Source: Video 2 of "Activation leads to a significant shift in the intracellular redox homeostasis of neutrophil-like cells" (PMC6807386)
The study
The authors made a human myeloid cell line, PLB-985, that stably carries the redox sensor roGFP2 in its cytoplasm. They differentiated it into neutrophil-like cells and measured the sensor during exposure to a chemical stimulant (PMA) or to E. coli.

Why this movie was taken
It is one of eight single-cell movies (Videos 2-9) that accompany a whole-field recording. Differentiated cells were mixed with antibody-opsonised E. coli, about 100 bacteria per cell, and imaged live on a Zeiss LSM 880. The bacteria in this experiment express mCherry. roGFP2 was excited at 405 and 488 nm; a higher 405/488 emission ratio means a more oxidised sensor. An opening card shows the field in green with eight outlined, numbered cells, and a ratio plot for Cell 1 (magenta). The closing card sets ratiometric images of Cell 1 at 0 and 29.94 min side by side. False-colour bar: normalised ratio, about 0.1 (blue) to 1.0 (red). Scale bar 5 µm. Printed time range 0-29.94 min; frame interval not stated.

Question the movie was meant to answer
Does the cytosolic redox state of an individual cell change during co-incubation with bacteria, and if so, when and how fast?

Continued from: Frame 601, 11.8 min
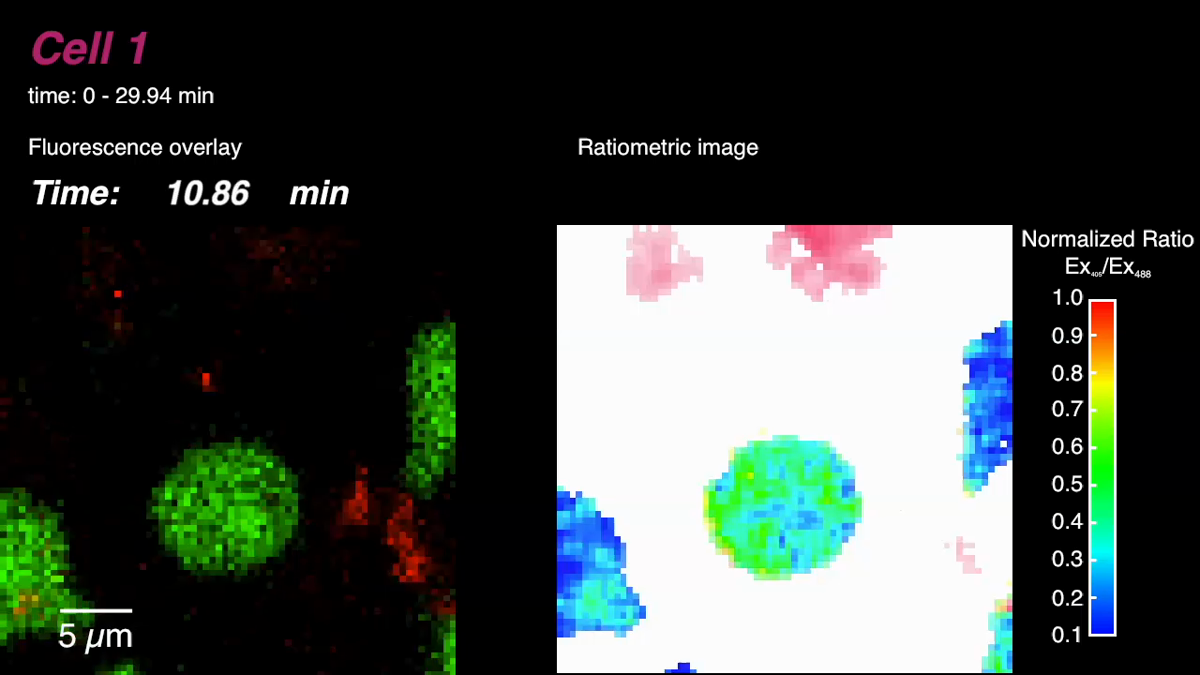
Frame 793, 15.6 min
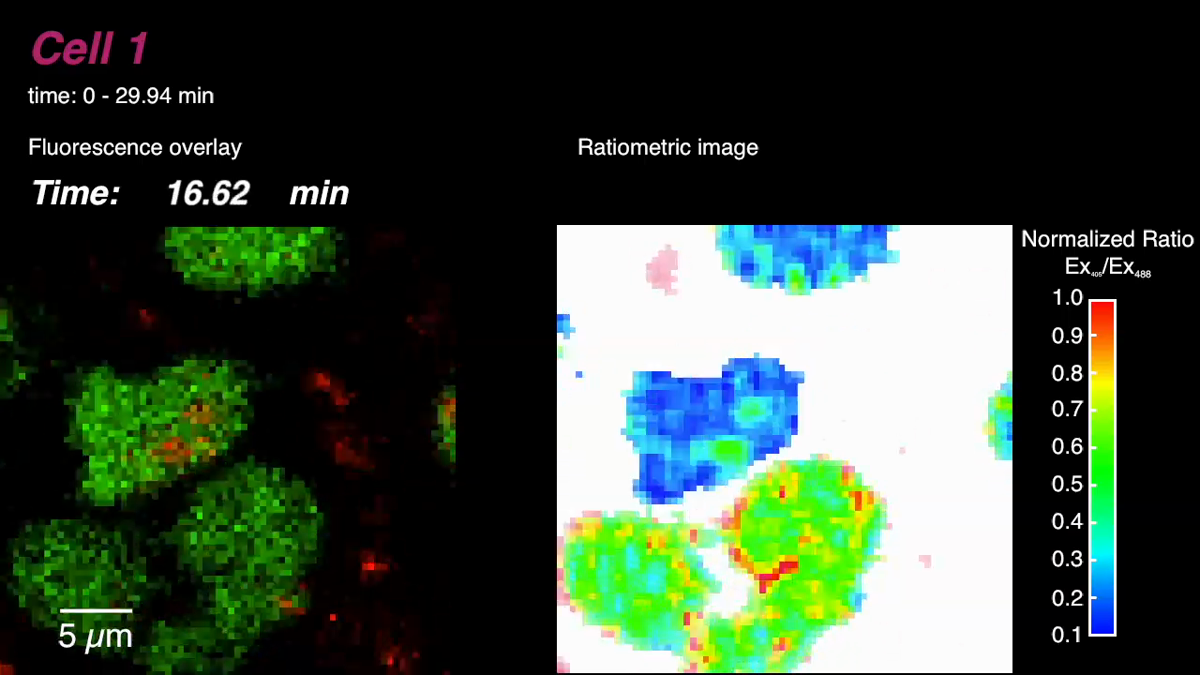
Cell 1's cytosol oxidises in a second step, and a neighbour that touches it follows. Cell 1's median roGFP2 ratio creeps from about 0.38 to 0.43 by 12.5 min on the clock, rises to about 0.60 by 14 min and then eases up to about 0.63 by 16.62 min. The plot shows the same renewed climb, less abruptly. Oxidant supply has probably pulled ahead of reduction again after the near-balance. The rim reaches 0.9-1.0 in places, but these thin, dim pixels remain unreliable.

A mostly reduced cell arrives from below at 11.5 min and meets Cell 1 by about 11.8 min. Cell 1 bulges toward it by 12.5 min and pushes out a short process on its free side from 13.5 min, so oxidation does not abolish shape change. The newcomer reads about 0.3 at 13.7 min and about 0.6 by 16.6 min. H2O2 could have spread to it from Cell 1, or it may have activated independently.

An E. coli signal settles against Cell 1's lower flank at about 15.1 min and overlaps its margin from 15.9 min, so bacterial binding is likely here, but only after oxidation is well advanced. Another neighbour carries overlapping mCherry yet stays near 0.2, except for patches near 0.3-0.5 at those spots. These could be oxidant around phagosomes, but bacterial autofluorescence or sensor exclusion could also raise the ratio.

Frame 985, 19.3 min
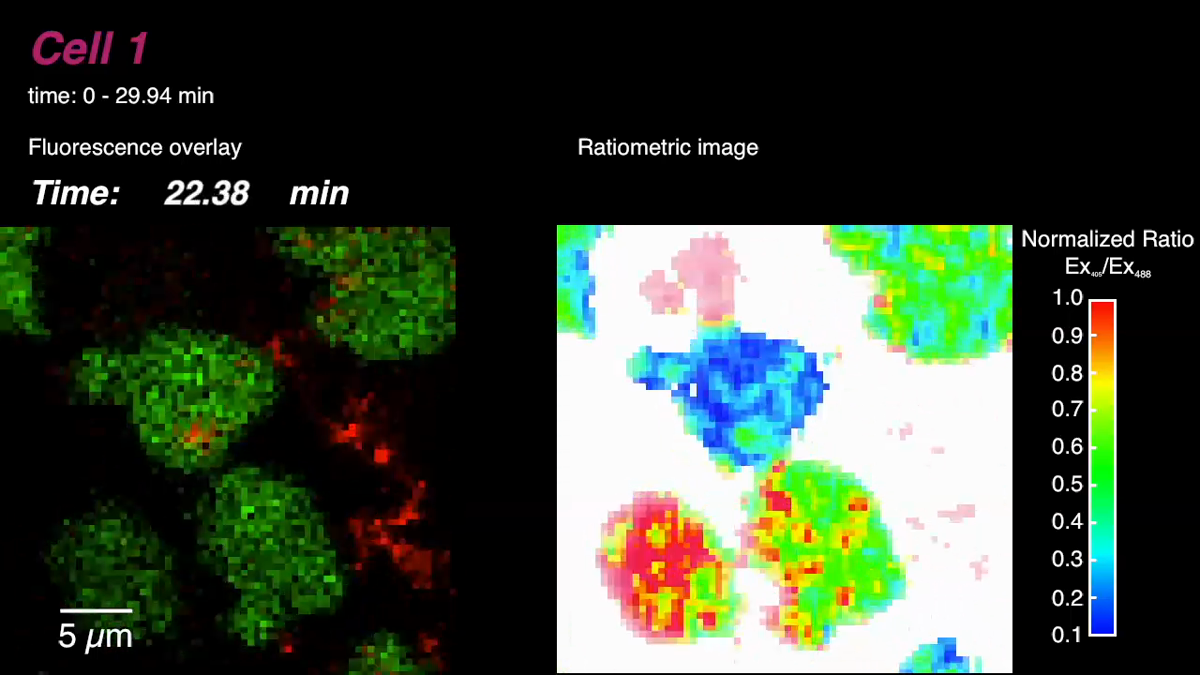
Cell 1's cytosol stops oxidising and settles at a new balance, with its median roGFP2 ratio holding at about 0.65 from 17 to 22.38 min on the clock. The sensor is probably not saturated, since the cell beside it climbs from about 0.6 to about 0.9 by 20.5 min, with a quarter or more of its area beyond the top of the scale. Oxidant supply has probably fallen to match reduction, or reductases have caught up. Cell 1 stays angular and lobed, so it can still remodel its surface.

The E. coli spot on Cell 1's flank stays with it until about 18.9 min and then fades. Nearly 4 min of contact favours a bound or ingested bacterium, yet the ratio does not rise further.

The neighbour's sensor dims as its ratio climbs. Oxidation itself lowers 488-excited emission, but defocus or leakage is possible, and dimness makes the peak less certain.

The reduced neighbour opens a notch at its mCherry signal by 20.49 min and rounds up again by 21.39 min. The signal persists through this, which favours attached or ingested E. coli, yet its cytosol stays near 0.2. Its closeness to Cell 1 weakens my idea of oxidant spreading between cells. A separate bacteria-bearing cell, probably the same one throughout, rises from about 0.25 to 0.5, consistent with independent activation.

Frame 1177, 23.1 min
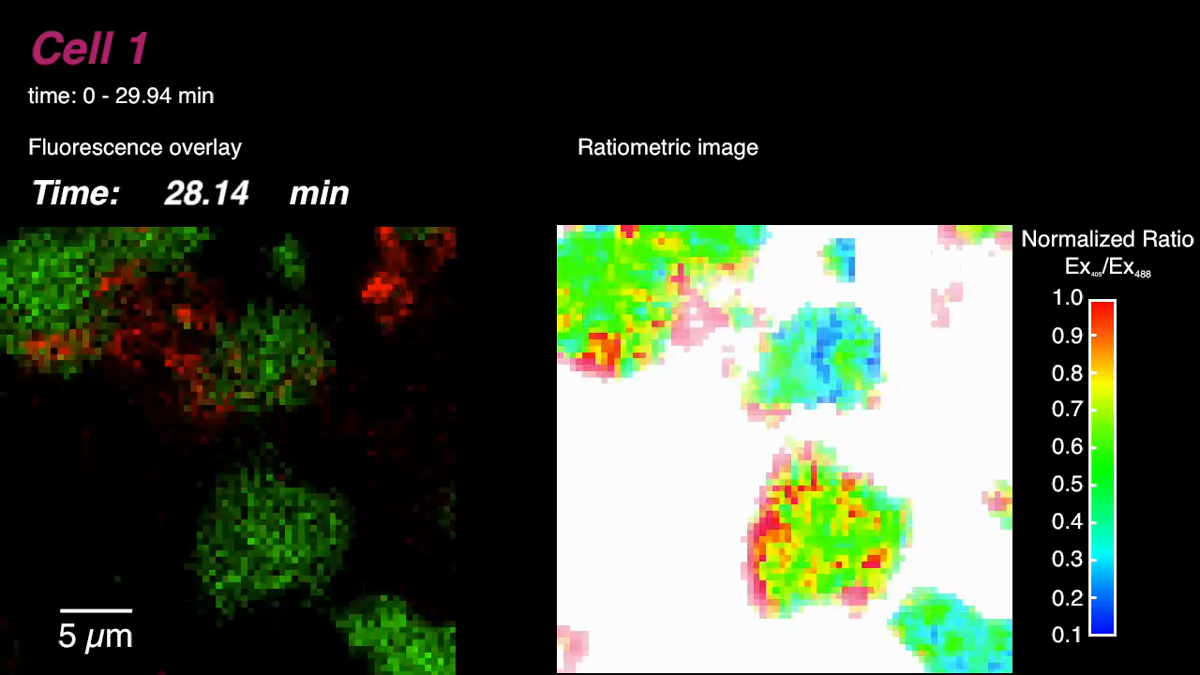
Cell 1's cytosol leaves its plateau and becomes slightly more oxidised. Its median roGFP2 ratio holds near 0.65, sags slightly to about 0.62-0.64 between 24 and 25.2 min on the clock, and then climbs to about 0.71 by 27-28 min, with patches at 0.7-0.9 more widespread. The plot shows the same small dip and late rise. Reduction probably gained briefly before oxidant supply edged ahead again, so the plateau was a temporary balance rather than a saturated sensor.

Cell 1 is still motile: by 24.09-24.27 min it extends an arm that touches the reduced neighbour, by 25 min it turns this side toward the highly oxidised cell and the two are joined by a narrow strand, and after that cell withdraws it rounds up.

The neighbour that had stayed reduced now starts to oxidise, from a median of about 0.23 at 24 min to 0.35 by 26.5 min and nearly 0.4 by 28.14 min, as E. coli gather along its flank from about 25.3 min. The rise follows contact with Cell 1, so oxidant transfer is possible, but this neighbour's own bacterial load explains it equally well. The highly oxidised cell is mostly out of view after about 25.7 min, so its fate is unknown.

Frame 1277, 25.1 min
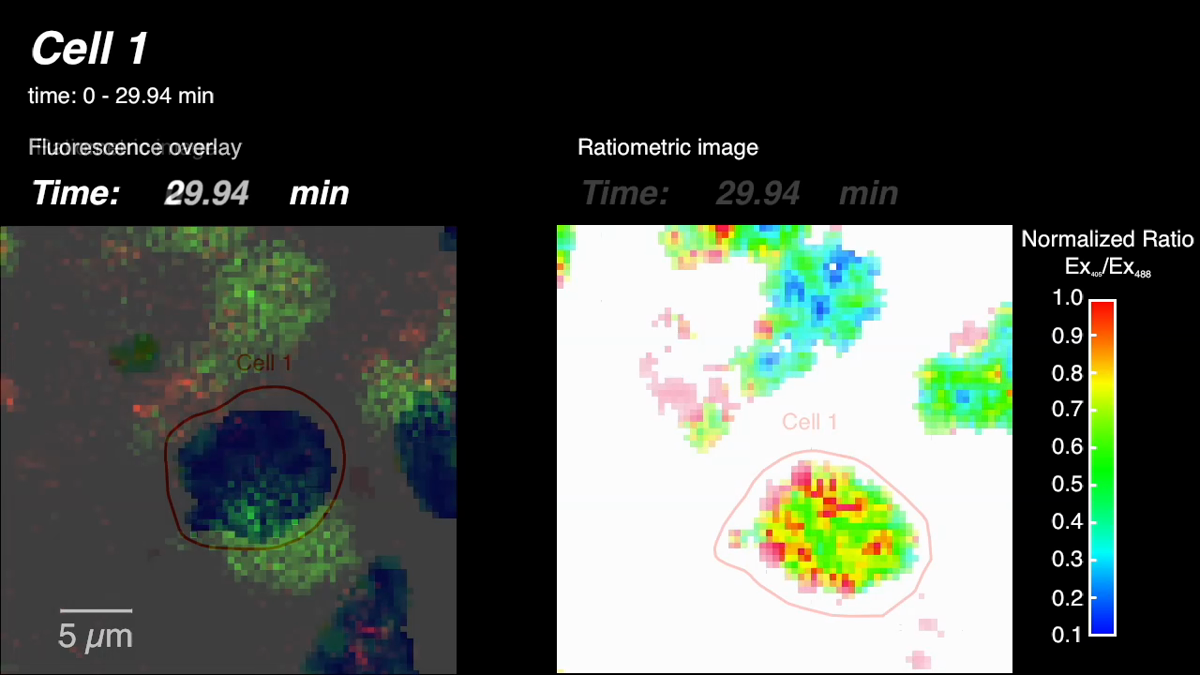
Cell 1 ends the recording with its cytosol still strongly oxidised and no sign of recovery. From 28.14 to 29.94 min on the clock, roGFP2 flickers around 0.6-0.8, with many patches at 0.8-1.0, in line with the plotted finish near 0.7. The closing card, still fading in, sets this against the nearly uniform low ratio at 0 min. Oxidant supply therefore still matches or exceeds reduction. Cell 1 becomes rounder, then oval, and shows no clear mCherry inside, so the bacterial trigger remains unproven.

The neighbour stretches toward an E. coli cluster, rounds up by 29.13 min, then extends a process several micrometres long to it by 29.67 min, either reaching for bacteria or trailing an attached tail. Its median ratio levels off near 0.37-0.40, still above its earlier 0.2, so its rise has stalled at a moderate level. A faint sensor-bearing fragment appears beside the bacterial cluster from about 28.8 min and accounts for some of the high-ratio pixels outside cells. Its signal is too weak to tell oxidised debris from noise.

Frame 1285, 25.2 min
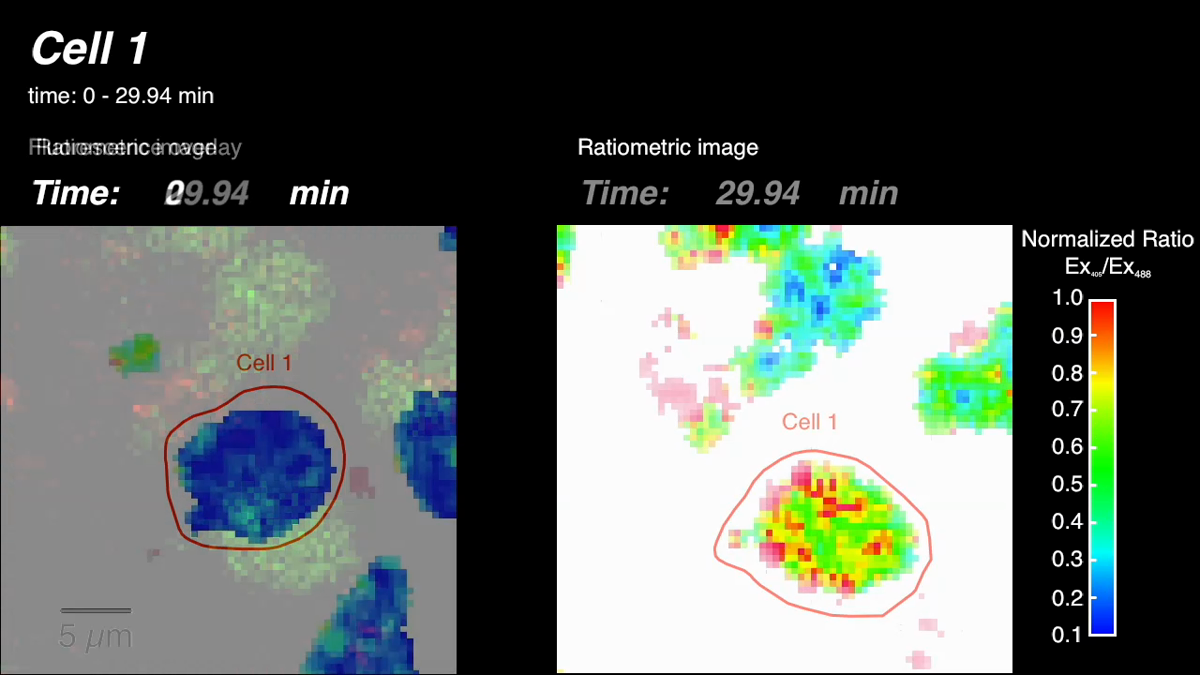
No biological time passes here: Cell 1 has finished its recorded response, and the closing card sets its 0 min state beside its 29.94 min state. At 0 min most of its roGFP2 reads about 0.1-0.2. At the end most of it reads about 0.6-0.8, with patches near 1.0, so the change involves nearly the whole visible cytosol. Cell 1 covers a similar area at both times (roughly 11 by 9 µm) and still carries measurable sensor. This favours oxidation inside a largely intact cell over gross lysis, although subtler membrane damage would not show.

The starting cell is less uniform than I said in the last note: a patch on its upper flank reads near 0.3. The apparent patch at its lower edge is partly overlain by the fading final image.

Two endpoints cannot explain the timing or the trigger; those rest on the earlier frames, in which sustained oxidation began at about 7.3 min.

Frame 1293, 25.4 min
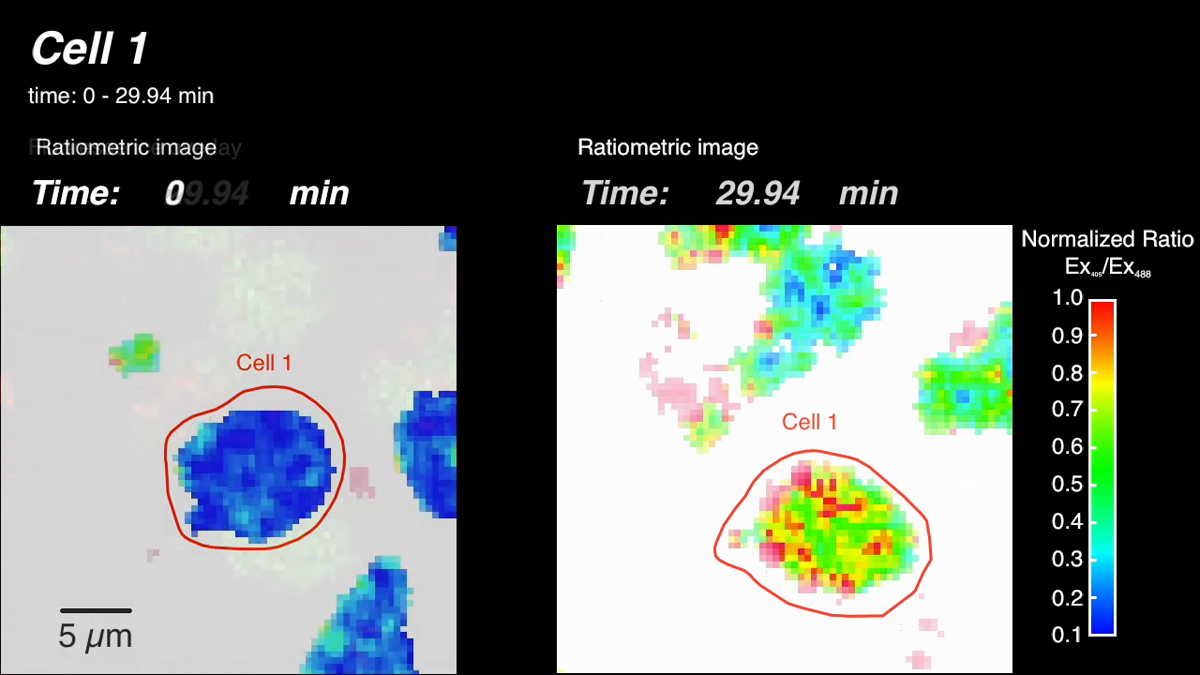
No biological time passes, and the clearing card leaves the conclusion unchanged: Cell 1's cytosol went from mostly reduced (roGFP2 about 0.1-0.2) to strongly oxidised (about 0.6-0.8, higher in patches) within 29.94 min. The patch on its lower flank at 0 min, which I had partly put down to the fading image, persists near 0.25-0.3 as the overlap clears. Cell 1 therefore began with slight unevenness, perhaps from pixel noise or uneven sensor signal, but far below its final level.

The final image also shows that oxidation differs between cells sharing the same bath: the bacteria-facing neighbour stays mostly near 0.2-0.4 and another cell at about 0.4-0.55. This favours each cell's own balance of oxidant supply, probably from NADPH oxidase, against glutathione- and NADPH-dependent reduction. Without an inhibitor or a bacteria-free control here, neither the oxidant source nor the trigger is established.

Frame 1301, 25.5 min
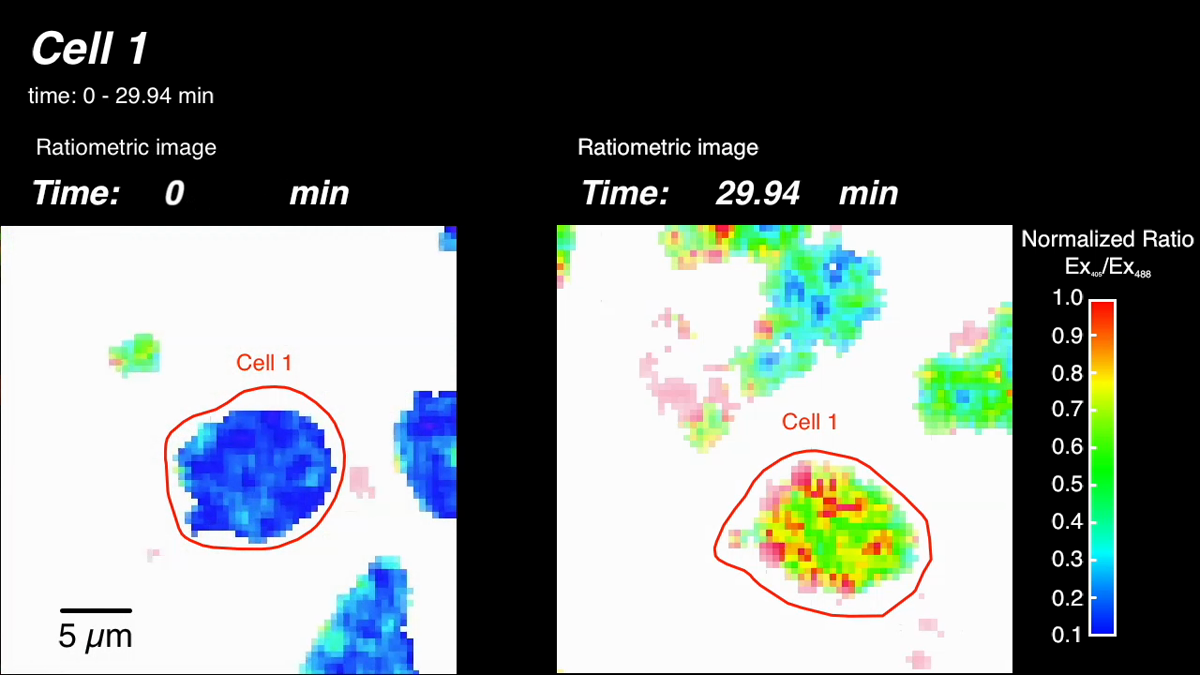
No biological time passes, and the fully cleared card confirms that Cell 1 began with a reduced cytosol. Nearly all its roGFP2 reads about 0.1-0.2 at 0 min, and the slightly higher patches on its upper and lower flanks (about 0.25-0.35) remain with the overlap gone. They are therefore part of the starting image, though too small to show whether they reflect real local oxidation or noise.

A faint, pale patch also lies just outside Cell 1 at 0 min, before its cytosol responded. The opening image shows neither clear mCherry nor roGFP2 there, and its bright E. coli clusters gave almost no such patches. It is therefore unlikely to mark bacteria and more probably reflects very weak signal, where a ratio says little about redox state. The rise to about 0.6-0.8 is different: it fills the cell where sensor signal is good, so it most likely reports cytosolic oxidation. Its source remains unproven.

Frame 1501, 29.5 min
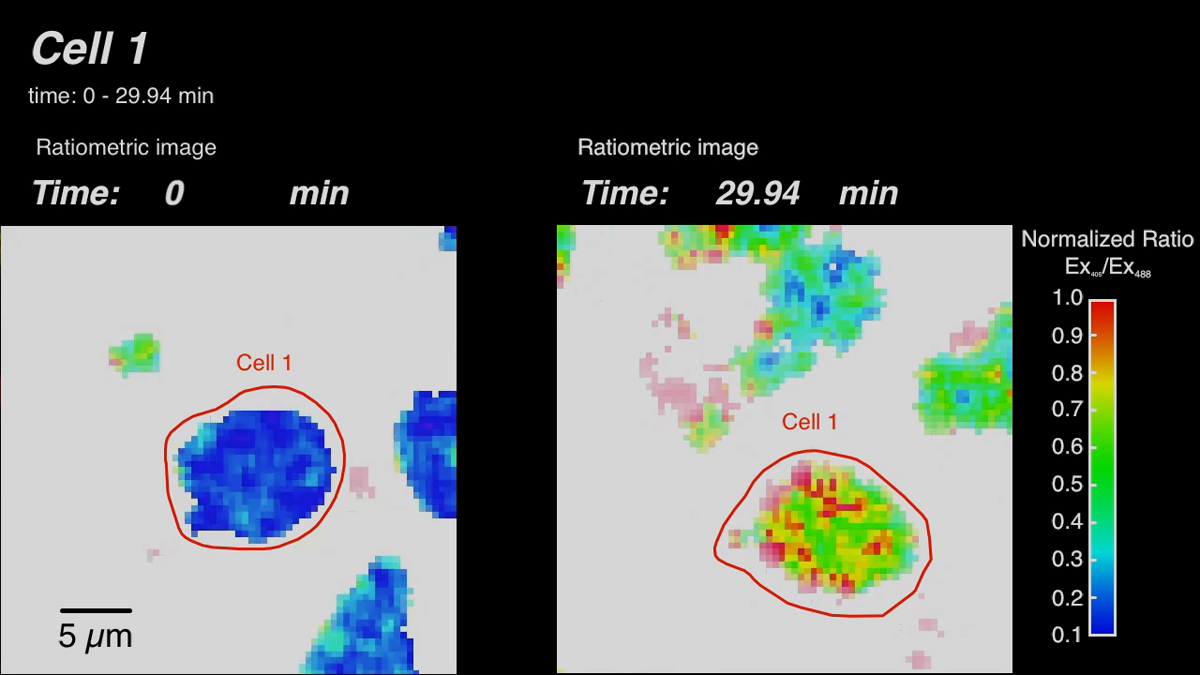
No biological time passes here. The closing card is only dimming, and the pattern of roGFP2 ratio in every cell is unchanged, so this is neither sensor loss nor recovery of Cell 1's cytosol.

For the question asked, Cell 1 stayed mostly reduced for about 7 min. It then oxidised in two faster steps, from about 7.3 to 10 min and from about 12.5 to 14 min on the clock, with a near-halt between them. It held a plateau near 0.65 with a slight dip around 24-25 min, then rose to about 0.7 and had not recovered by 29.94 min. A delayed, cell-specific imbalance between oxidant supply, plausibly from NADPH oxidase, and glutathione- and NADPH-dependent reduction would explain this course. The movie shows bacteria against Cell 1, but it does not prove uptake or identify the oxidant source.

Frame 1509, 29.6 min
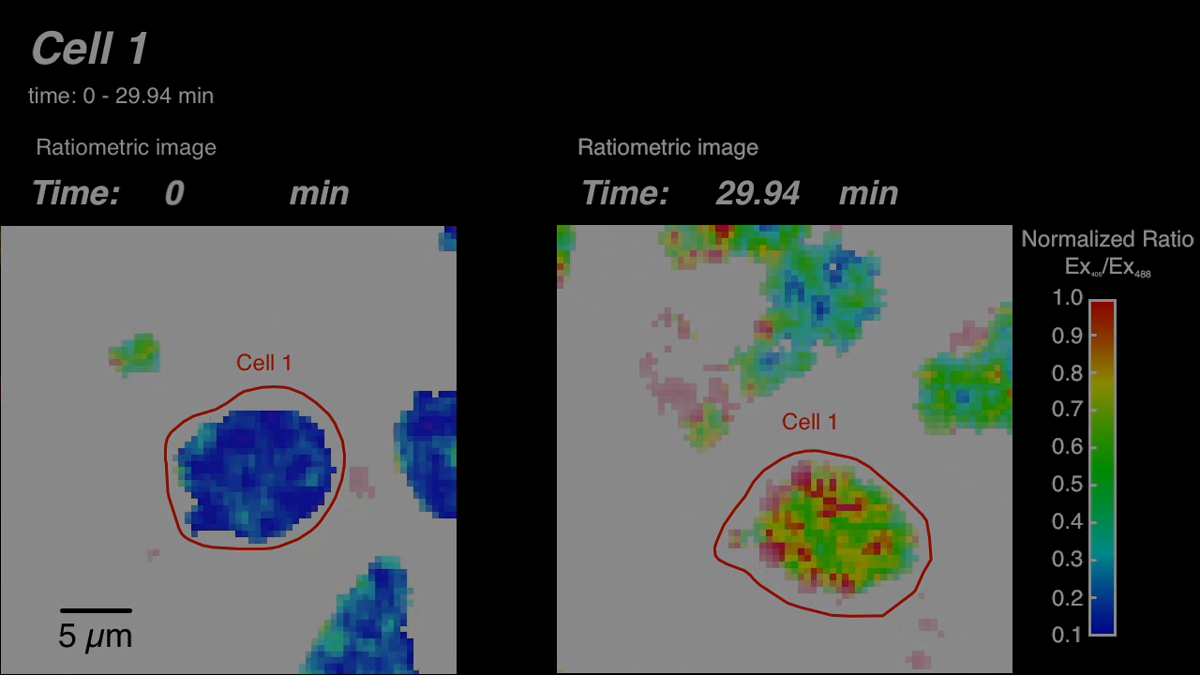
Cell 1 and its neighbours do not change here, because the closing card is only fading to black. The ratio pattern in each cell stays the same as the images and the ratio scale dim together, so the dimming is neither loss of roGFP2 nor re-reduction of the cytosol.

One caution applies to my earlier readings of Cell 1's rim. At 29.94 min, several rim pixels share the tone of pixels lying outside cells. It is the tone of ratios beyond the top of the scale, drawn paler where the signal is weaker, and it does not follow the bacteria. Rim pixels of this kind are dim, so they should not be counted as strong local oxidation. The main result does not depend on them, since the cell interior moved from about 0.1-0.2 to about 0.6-0.8. Whether bound or ingested bacteria, through NADPH oxidase, caused this remains a probable but untested explanation.

